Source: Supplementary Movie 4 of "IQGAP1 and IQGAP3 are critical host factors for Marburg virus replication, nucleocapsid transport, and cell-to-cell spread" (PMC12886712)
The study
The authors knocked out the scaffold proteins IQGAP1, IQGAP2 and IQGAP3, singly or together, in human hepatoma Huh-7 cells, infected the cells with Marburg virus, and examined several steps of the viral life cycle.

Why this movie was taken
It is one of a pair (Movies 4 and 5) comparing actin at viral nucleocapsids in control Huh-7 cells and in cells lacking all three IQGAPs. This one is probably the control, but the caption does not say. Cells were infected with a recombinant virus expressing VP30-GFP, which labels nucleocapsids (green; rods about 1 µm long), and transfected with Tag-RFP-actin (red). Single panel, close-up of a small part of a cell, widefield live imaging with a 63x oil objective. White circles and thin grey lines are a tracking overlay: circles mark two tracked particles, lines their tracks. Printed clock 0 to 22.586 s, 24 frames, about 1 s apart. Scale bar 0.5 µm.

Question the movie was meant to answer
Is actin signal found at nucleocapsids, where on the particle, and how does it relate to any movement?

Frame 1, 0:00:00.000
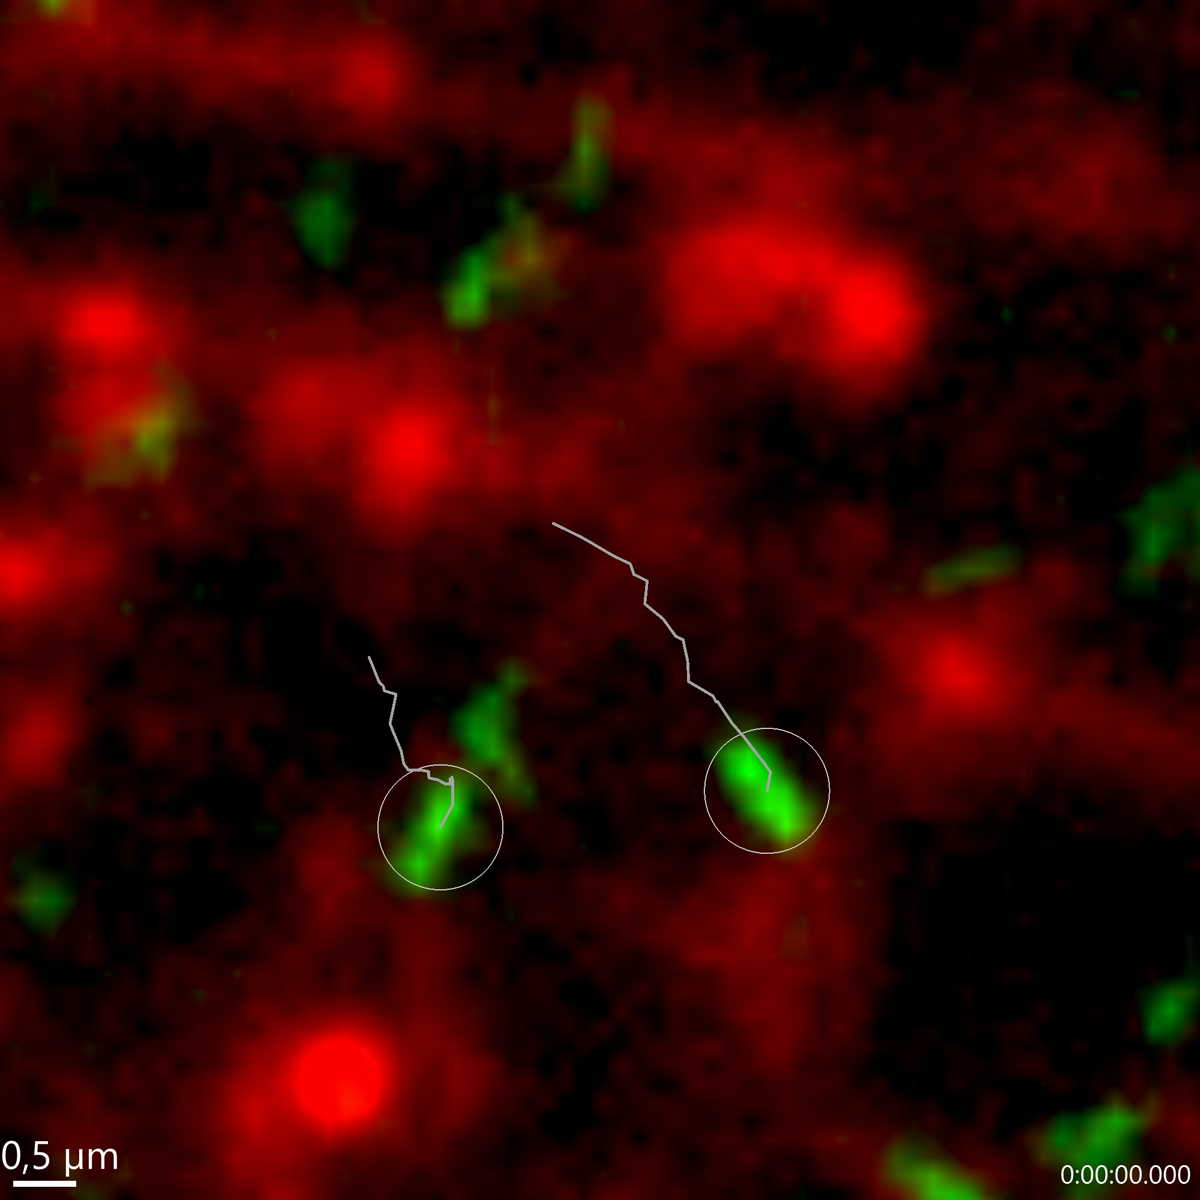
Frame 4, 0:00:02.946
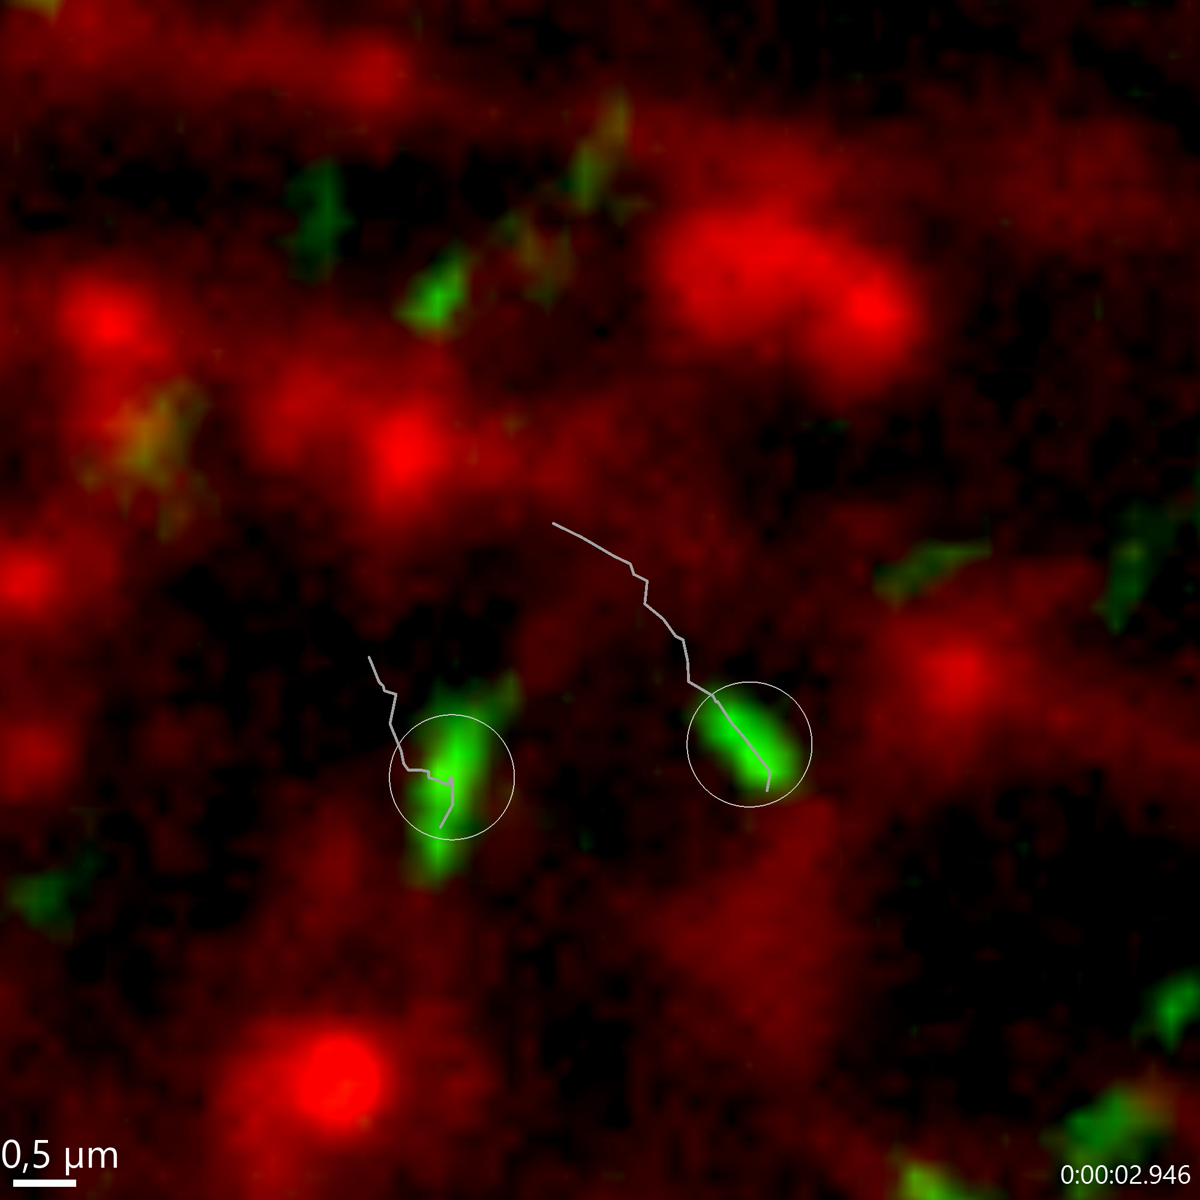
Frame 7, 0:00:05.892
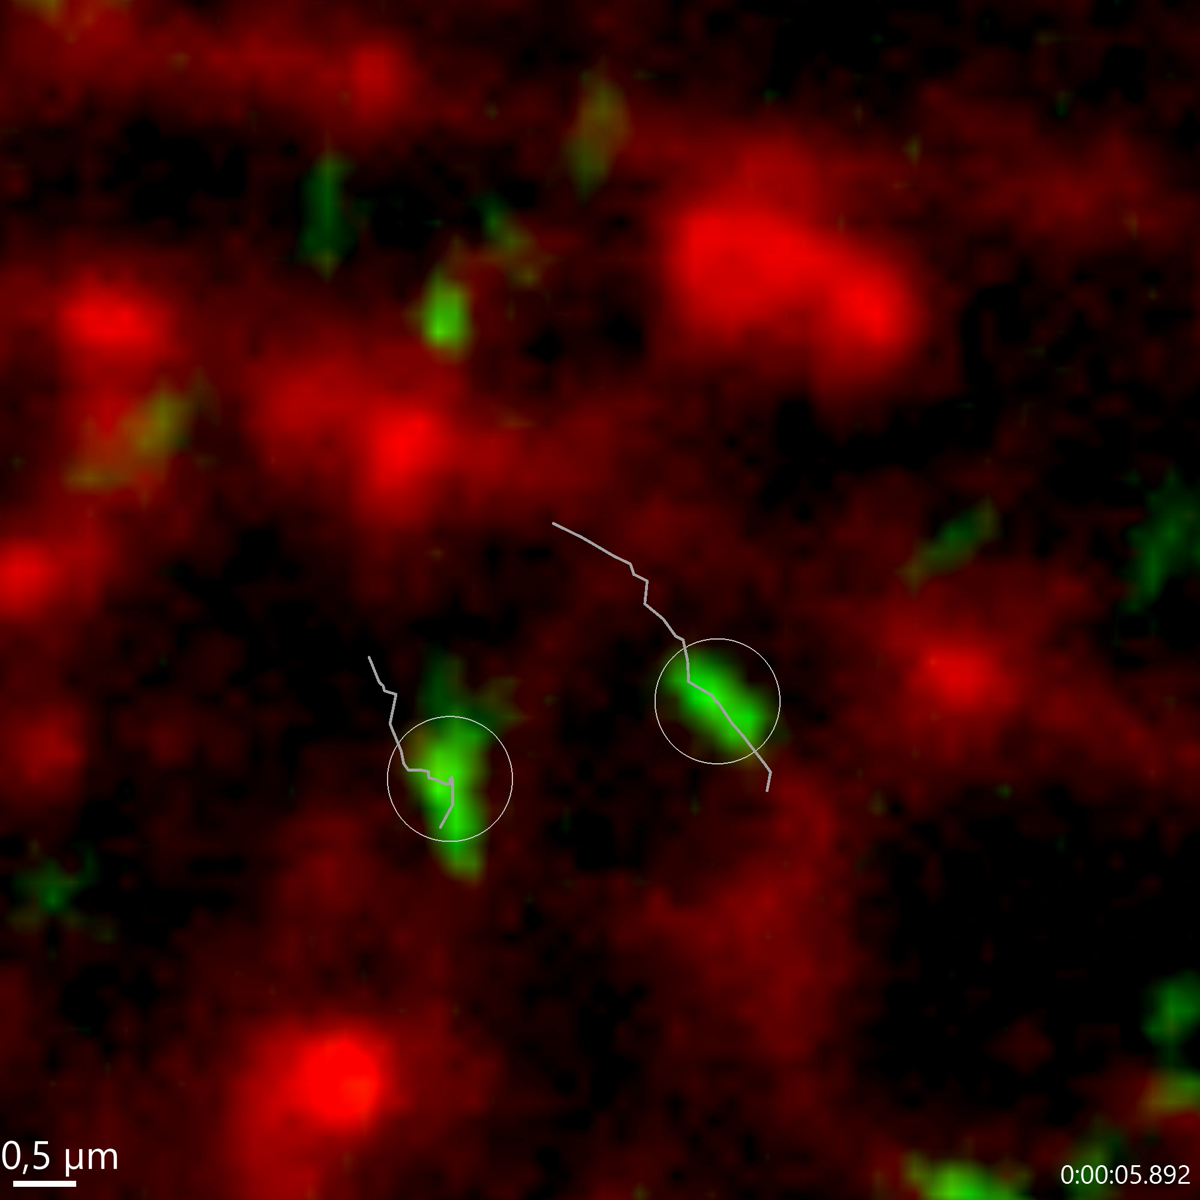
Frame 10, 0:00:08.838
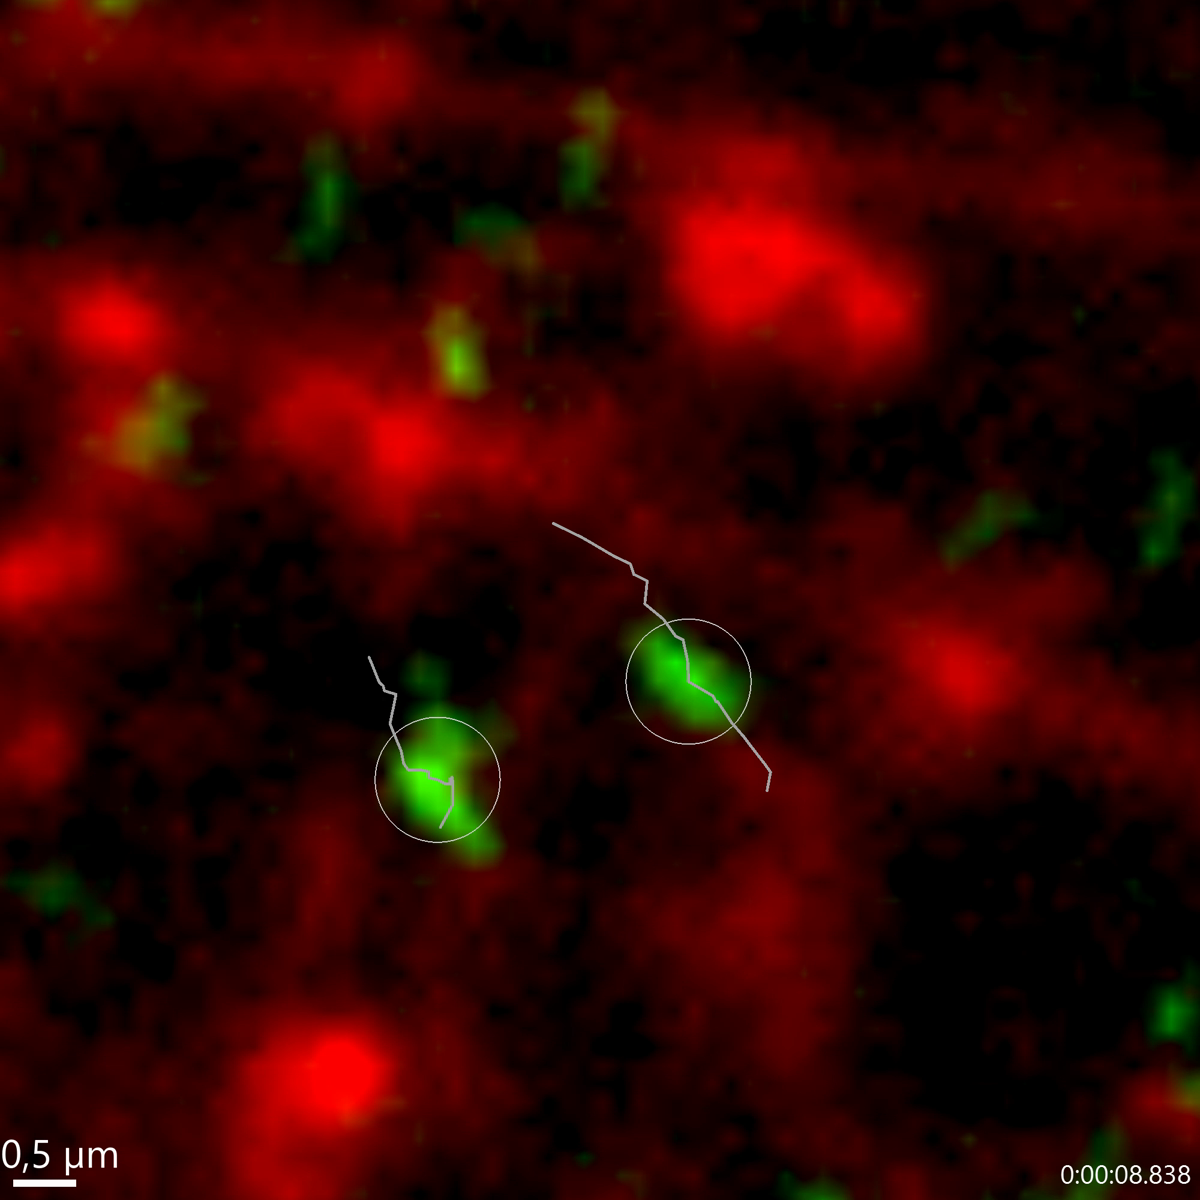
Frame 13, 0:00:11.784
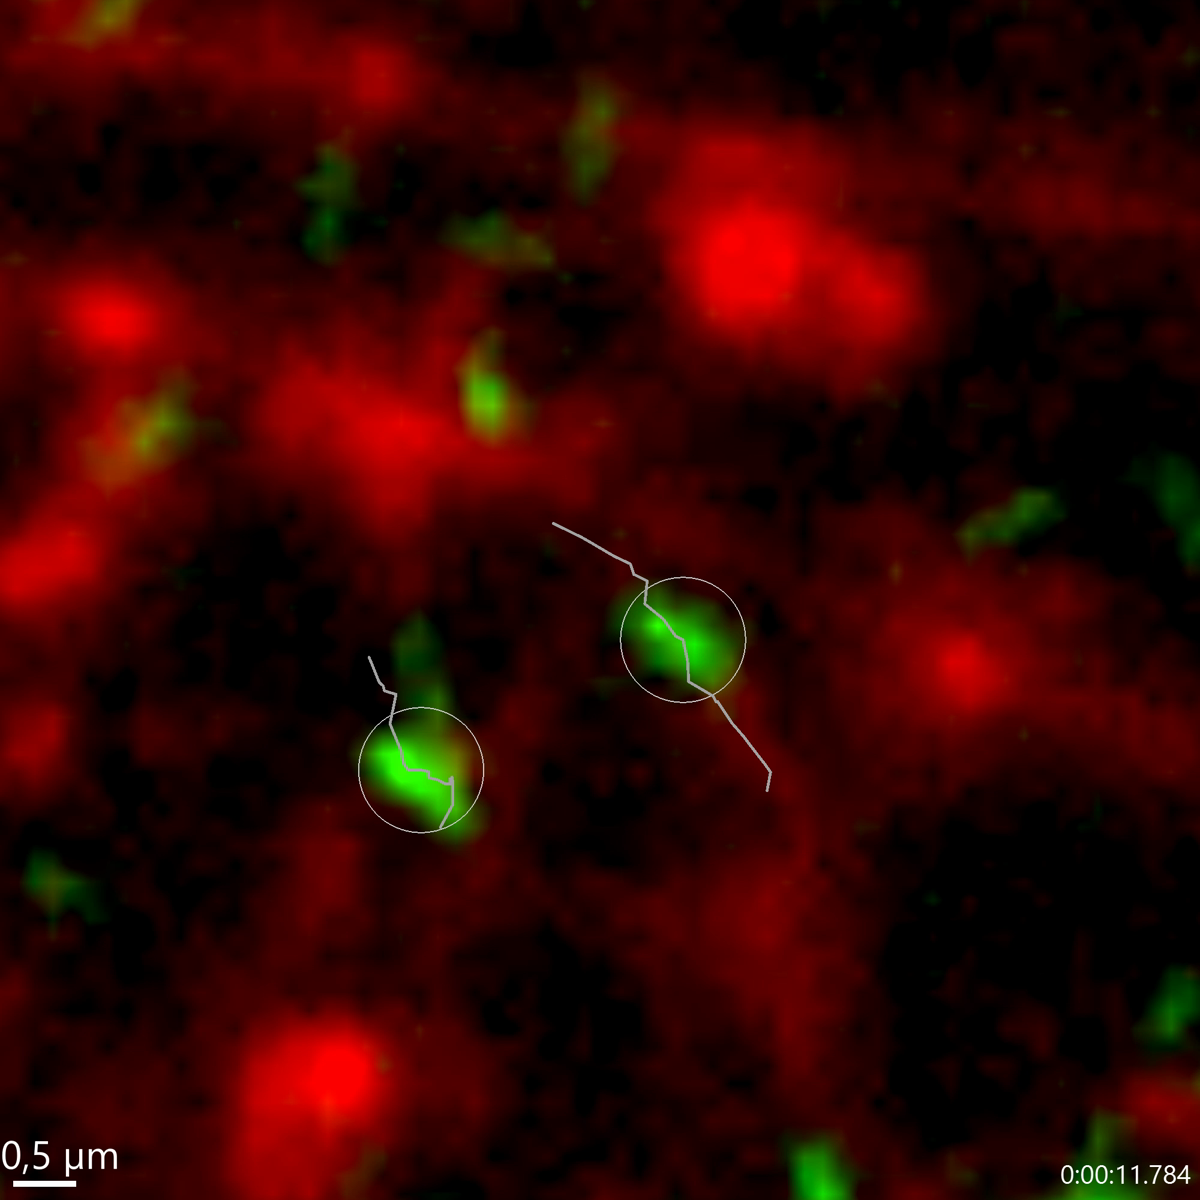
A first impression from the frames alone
An untracked nucleocapsid reverses direction roughly along its own axis. Frames: this faint rod first shifts a few tenths of a micrometre toward the central region during about the first 4 s. It then turns back and travels roughly 1 µm the other way, toward the margin, with no obvious U-turn of its axis. The nearby actin patch stays in place. Inference: if actin pushes from one end, reversal without turning means the active end switched, both ends can nucleate actin, or the first movement was caused by something else (diffusion, a passing flow, a tether). A fixed-polarity motor built into the nucleocapsid would not predict this. The rod is faint, so its axis is uncertain.

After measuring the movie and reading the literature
A virus rod slides back, then outward, unturned
One Marburg virus nucleocapsid slides about half a micrometre inward along its own length and then about 1.4 micrometres outward without turning round; the movie shows no actin at its outer end that would mean it swapped driving ends, but it does not prove what moved it.

What failed first: inner-side actin does not follow the rod's speed (Spearman 0.27-0.40, p 0.05-0.20), and its match to the rod's position falls from 0.90 to r 0.26 once the shared outward trend is removed. The movie therefore does not show what pushes this rod, and everything below concerns one rod and one reversal.

The reversal is real. The faint rod above the right-hand actin patch is followed in 24 of 24 frames. It slides about 0.5 µm inward in 4 s, then about 1.4 µm outward, stalls in frames 12-16 and parks after frame 18. Most of this is along its own axis (-0.48 axial against -0.16 transverse, then +1.00 against +0.12), with no half turn. Two near-stationary rods move at most 0.17 µm over the same interval, although two other mobile rods reach 0.55-0.69 µm. Drift is negligible.

For an end switch, actin should sit at the outer end during the inward leg. It does not: outer red in frames 1-5 is -11 to +1 grey levels against its time-median, and an added tail of the size seen on tracked rod 2 would have been visible. A tail less than about half as bright would be missed. Actin lies on the inner side. It rises clearly only at frames 16-18, with the smaller second step, is weak by two of four baselines in the main run, and stays high when the rod is parked.

I favour, weakly, a passive axial slip followed by motion helped by actin at the unchanged inner end. That is the reader's third option, a first movement with another cause. Diffusion along the axis is a close rival, and neighbouring cortical actin carrying the rod is possible. Cause and force are untested.

Similar excursions occur in Movie 6, which lacks an actin label: 18 of 2399 windows, out of 299 mobile ones, with an estimated pixel size, unchecked links and only partial axis alignment. The motion is uncommon but ordinary, and no reversal with actin was replicated.

The source paper describes tails at one end and mostly short, oscillatory motion. Figs 1 and 4 and all three supplementary figures do not show or score this event. The nearest opened work, on Ebola, links rear actin pulses with direction changes; a review says how one end is chosen is unknown. Only the single axial reversal is left as new. Brighter two-colour movies with many reversals would settle the cause.

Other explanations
1. All axial confined diffusion, no motor: about 33%. For: source paper calls most nucleocapsid motion oscillatory, like Brownian motion; no speed/actin coupling; Movie 6 elongated rods move 2.4 times more along than across their axis (partly localisation error). Against: 1.4 µm outward run; lag-1 axial autocorrelation +0.30.
2. Advancing actin belongs to the neighbouring cortex and carries or pushes the rod: about 15%. For: a red blob is left of the rod before contact and red stays after it parks. Against: the bright patch centroid is still.
3. End switch or both ends active: about 5%. Against: no outer red in f1-5, 0 of 1 rod. A tail fainter than about half that of rod 2 is not excluded.
4. Artefact (swap, flip, drift, shared flow): about 2%. Neighbour step correlation 0.18 x, -0.06 y overall, but 0.45 x in the first six steps, so a local shared nudge at the start remains possible.

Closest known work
Nearest: PMC7407605 (opened, passages): Ebola nucleocapsid-like structures with pulsating actin tails at the rear; pulses appear to correlate with changes in direction; about 80% of directed tracks have a tail. Same: rear actin rise around a change in movement. Differs: Ebola, transfected, no axial reversal without turning. Left as new: one Marburg rod reversing along its axis with actin visible at one side only.
PMC9333320 (opened): review; tail at one end, perhaps the barbed end; how the end is chosen unknown.
PMC6923871 (opened): Marburg nucleocapsid-like structures, mean 167 nm/s, varied directions unexplained.
PMC4199773 (opened): IQGAP1 comets at rear of moving Marburg nucleocapsids.
PMC12428937 (opened): bidirectional nucleocapsid traffic in intercellular bridges, not one rod reversing.
PMC3891563 and PMC12607913, opened: nothing on reversals in the passages returned.

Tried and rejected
Drift or splice; thresholds and particle swap; jitter; motion shared with neighbours. Red disks beyond each end mix in static halo; in that measure the inner end rises from -16 to +34 and the outer falls slightly. First kymograph line for tracked rod 2 missed its curved path; replaced by fore/aft disks that find its tail. Rejected from my first version: that the 0.90 red/rod correlation shows pushing; detrending, time shifts and the velocity test do not support it. Five searches found no paper on reversals of single filovirus nucleocapsids.

